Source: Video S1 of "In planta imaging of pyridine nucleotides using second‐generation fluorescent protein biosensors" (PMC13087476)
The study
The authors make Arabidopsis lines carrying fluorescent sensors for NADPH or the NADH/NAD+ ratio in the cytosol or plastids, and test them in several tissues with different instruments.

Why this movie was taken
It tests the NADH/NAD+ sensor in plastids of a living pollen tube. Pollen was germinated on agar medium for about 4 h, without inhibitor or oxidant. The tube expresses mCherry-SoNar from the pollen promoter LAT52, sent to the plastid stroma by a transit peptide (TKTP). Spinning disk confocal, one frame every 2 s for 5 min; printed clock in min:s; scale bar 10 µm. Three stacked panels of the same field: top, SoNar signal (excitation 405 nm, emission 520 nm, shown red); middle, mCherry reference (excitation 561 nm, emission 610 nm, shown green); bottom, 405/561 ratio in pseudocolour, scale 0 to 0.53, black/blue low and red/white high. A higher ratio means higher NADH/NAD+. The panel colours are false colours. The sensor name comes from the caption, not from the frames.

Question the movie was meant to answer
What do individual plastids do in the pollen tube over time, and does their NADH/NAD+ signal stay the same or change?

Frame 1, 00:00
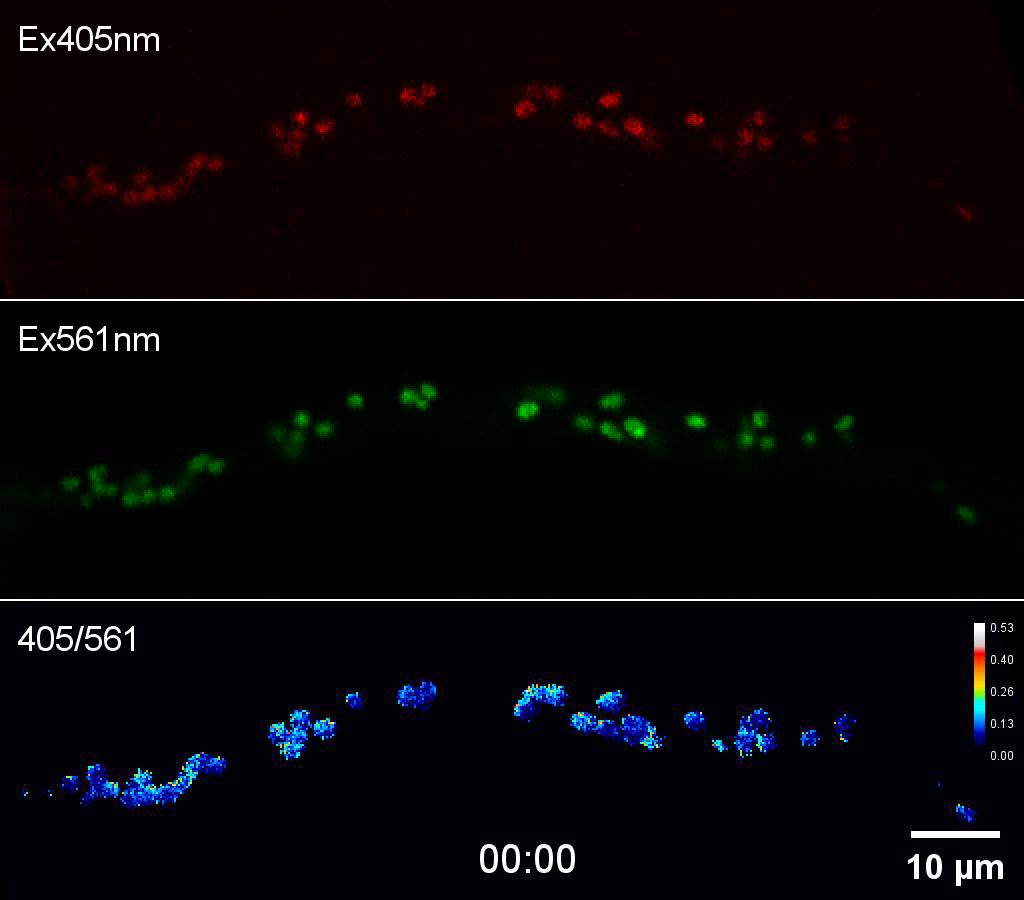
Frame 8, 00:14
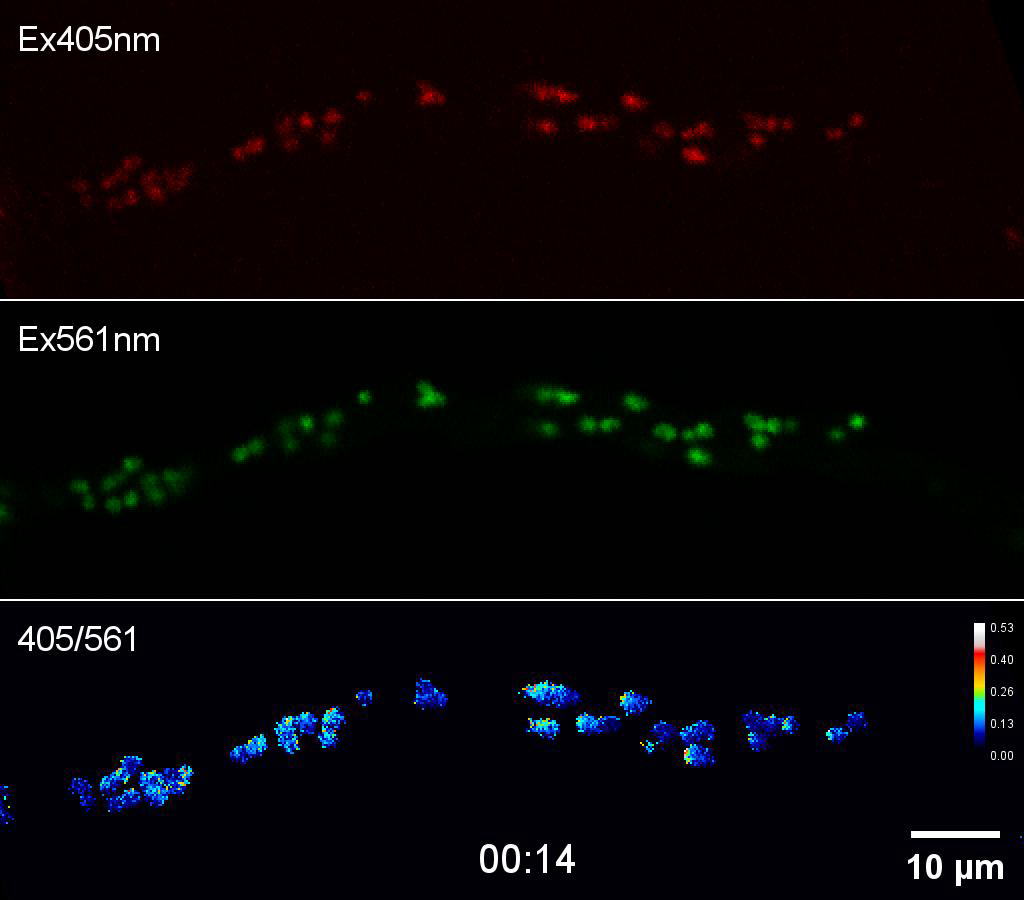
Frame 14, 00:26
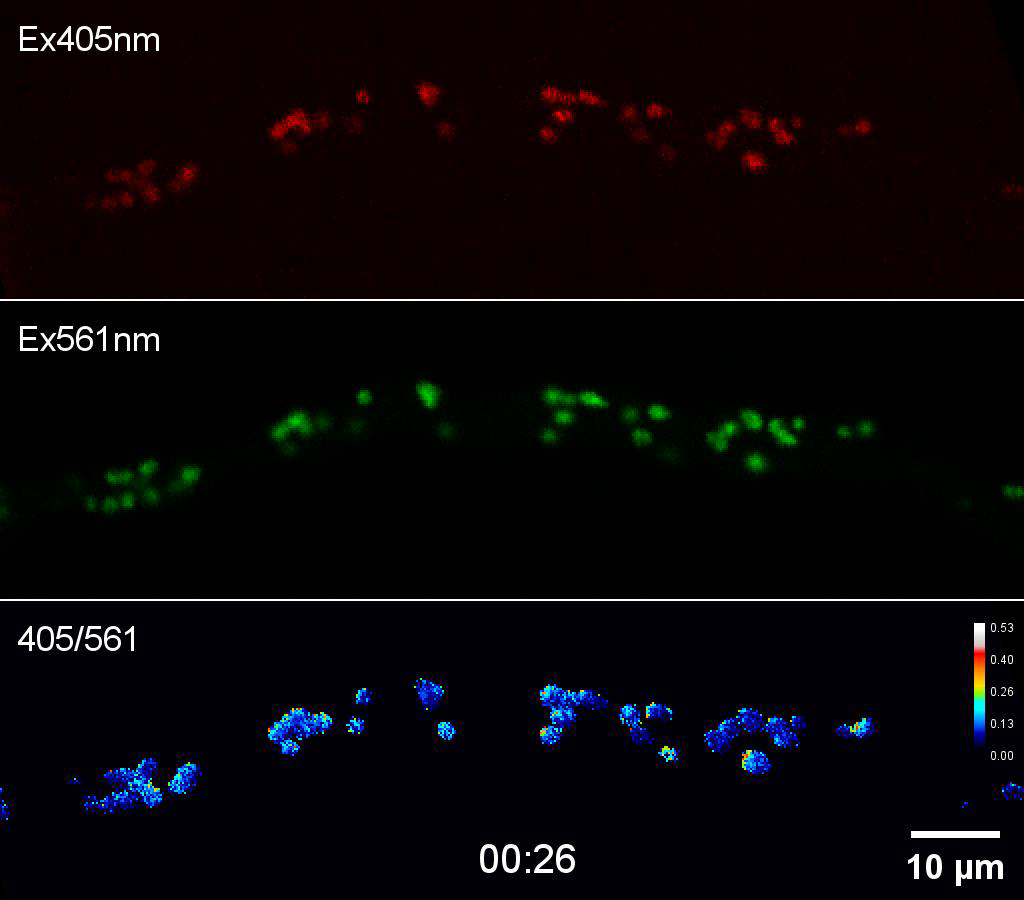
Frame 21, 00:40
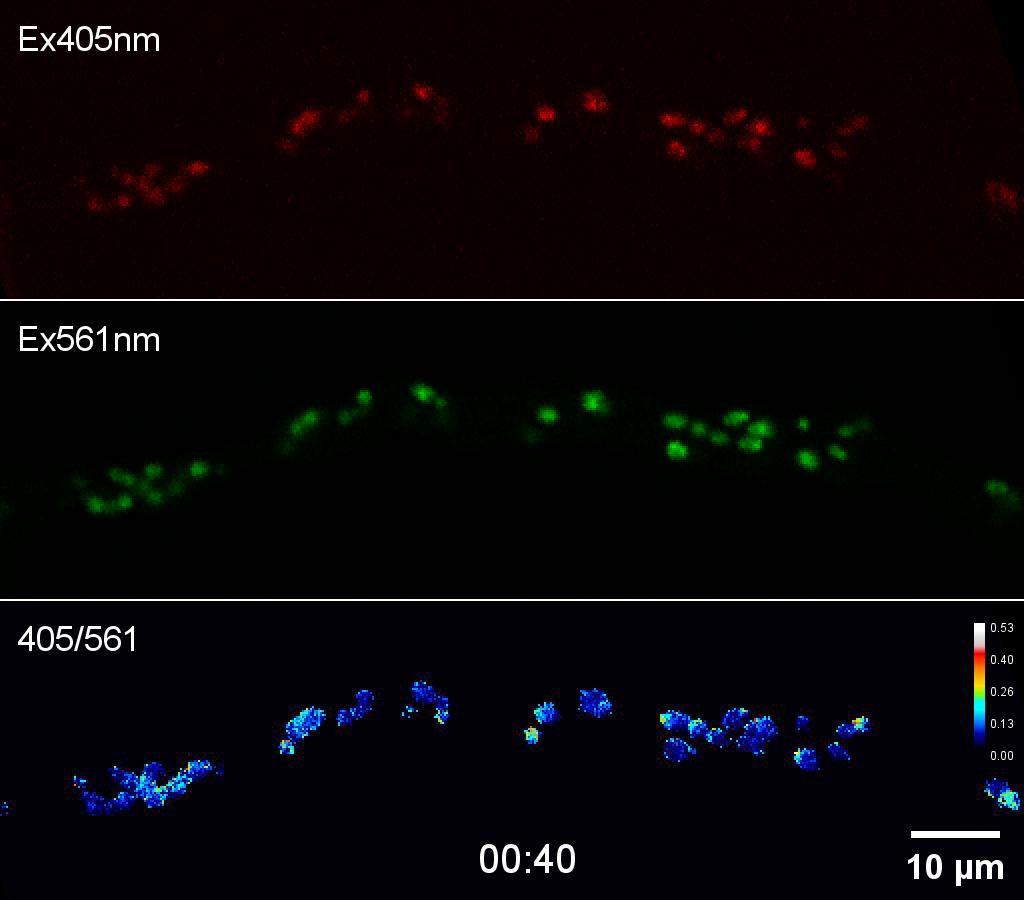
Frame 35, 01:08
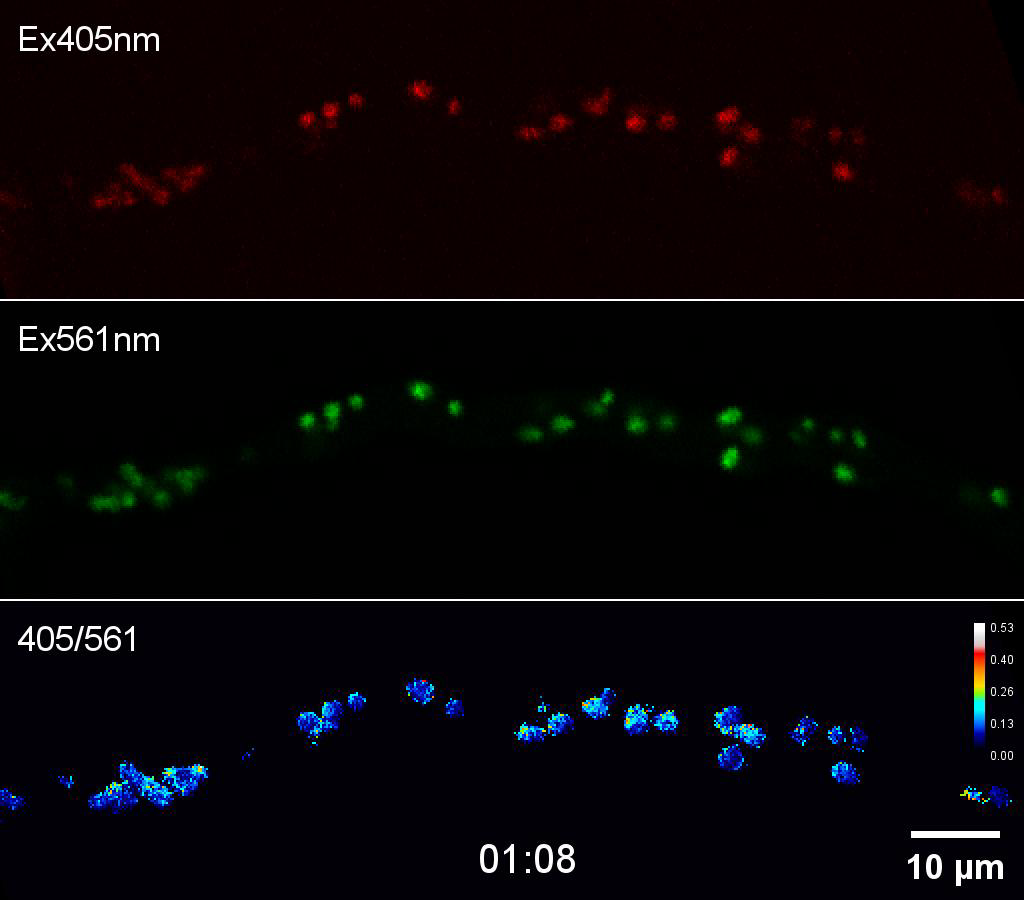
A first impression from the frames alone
One fixed site at the bend keeps a plastid parked almost throughout, and queues form behind it. Seen: a plastid sits within about 1-2 µm of the same spot at the crest in nearly every sampled frame from 00:00 to about 04:16. The spot is vacant around 04:22-04:36 and occupied again by 04:50. The solitary plastid, the parked pair and the stalled leader of the 02:48-03:40 queue all stand here, so what the notes treat as separate stalls share one address. Occupants change or are joined by others, so the place may matter more than the plastid. Inference: this could be a cortical capture site, a break or branch in the actin cables at the bend, or a tether. Alternatively, the crest may simply be where the flank stays best focused, or one slow plastid may remain by chance.

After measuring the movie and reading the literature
Slow plastid clump at bend, no proven site
In one pollen tube a plastid stood near the crest of the bend in 88% of frames, but this was mostly one slow clump of about three plastids, the four later arrivals moved on within 24 seconds, and the occupancy is not beyond chance, so a special parking place is not shown.

A capture site should hold more plastids than chance and should stop newcomers. Neither test was met here. Repeats at other bends, and labelled actin or ER, are unavailable, so cause is untested.

What is seen: in this one tube a plastid lies within 2 µm of the crest in 133 of 151 frames, with the main gap at 04:16-04:44. The first reader's occupancy and timing are about right.

The occupants change its meaning. Three touching plastids sit there at the start. The clump creeps back about 3 µm over two minutes, sheds a member at frames 66-70, and its main member leaves at about frames 98-110. Tracks of this clump give 77 of the 89 points of occupancy. The four later arrivals cross the 4 µm disc in 12-24 s (one still in transit at the end); elsewhere the median is 12 s, and the difference is not significant (p=0.36). Identities within the clump are uncertain, and four arrivals cannot exclude modest slowing.

Is the place exceptional? Two spots, one on the neighbouring flank and one low in the crowded left part, hold a plastid for 103 and 105 frames without a break, against 71 at the crest. On the other side, at 2 µm the crest is the most occupied spot in the middle of the tube. Shifted tracks match that in 11% of trials, as does a narrower test whose maximum lies elsewhere. These results are suggestive at most.

A wider slow stretch is the strongest rival. Around the bend 8 of 28 visitor fragments dwell at least 30 s, against 1 of 106 in the next 30 µm. This split was chosen afterwards and the fragments are not independent. Median speed there also rises from 0.06-0.10 to 0.15-0.24 µm/s after frame 90, so the slowness did not last. Slow zones persist between halves in this tube, but not significantly in the other two.

The queue is partly real: a spaced line tightens at frames 100-106 and one member stalls for about 12 s. Other plastids pass the parked clump lower in the tube.

I favour ordinary stop-and-go movement (about 70%); long parking occurs in 3 of 3 other growth movies. The source describes forward and backward pollen plastid motion and slow and fast root-hair plastids, but Figure 5 plots no positions or dwell. The most relevant 2024 paper could not be read.

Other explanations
1. Broad, temporary slow stretch around the bend, about 10-13 µm (about 20%). For: 8 of 28 against 1 of 106 dwelling fragments; speed up to frame 90. Against: post-hoc, one tube, fragments not independent, speeds rise after frame 90.
2. Fixed point capture site, actin branch or tether (about 6%). For: highest 2 µm occupancy in mid tube, several successive plastids. Against: p=0.11, 0 of 4 later arrivals held, drift, rival sites.
3. Focus alone (about 2%). Plastids are dim at x=450-550 and lower in the tube, so detection is uneven; but the crest traces are continuous and truly slow.
4. Plastid adhesion or mutual obstruction (may coexist). Members touch and compact at frames 100-106, yet others pass the clump lower in the tube at frames 23-32. Not separable here.
5. Frozen or duplicated frames: excluded, minimum frame difference 0.89. Whole-field drift: neighbours move differently.

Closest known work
Nearest opened: PMC13087476 (the source): same movie, bidirectional pollen plastid motion, slow and fast root-hair plastids. Left as new: only the dwell measurements in this one pollen tube.
PMC13680970 (opened): plant organelle runs and pauses, lengthened by artificial microtubule anchors. Same: pauses are normal motility. Differs: leaf epidermis; no pollen plastid dwell in passages read.
PMC10346980 (opened): lipid droplets in Arabidopsis pollen tubes depend on actomyosin. Same cell, other organelle, no fixed site in passages read.
PMC10726010 (opened; abstract): transient ER contacts linked to plastid behaviour; untested here.
PMC9763403 (opened): same sensors in pollen tubes; keyword search found only a reference hit.
Unread and likely nearer: Liu, Chustecki & Lim 2024 on mitochondria and plastid motion in Arabidopsis pollen tubes (citation in a check, not found); Madison et al. 2015 (unavailable).

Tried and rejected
Fixed point site: 1-D and 2-D shifted-track nulls (p=0.11 each), removal of the starting clump, and transit times of later arrivals all fail to support it. Bend-specific parking: S2 and S3 park plastids at many positions. Persistence of slow zones: present in S1, not significant in S2 or S3. Frozen frames: none. Limits: few long tracks, one bent tube, link swaps in touching clumps (tracks 0 and 49 may merge plastids), only 60 shifts in the 2-D null, n=4 later arrivals. Non-significance is not proof that no site exists.

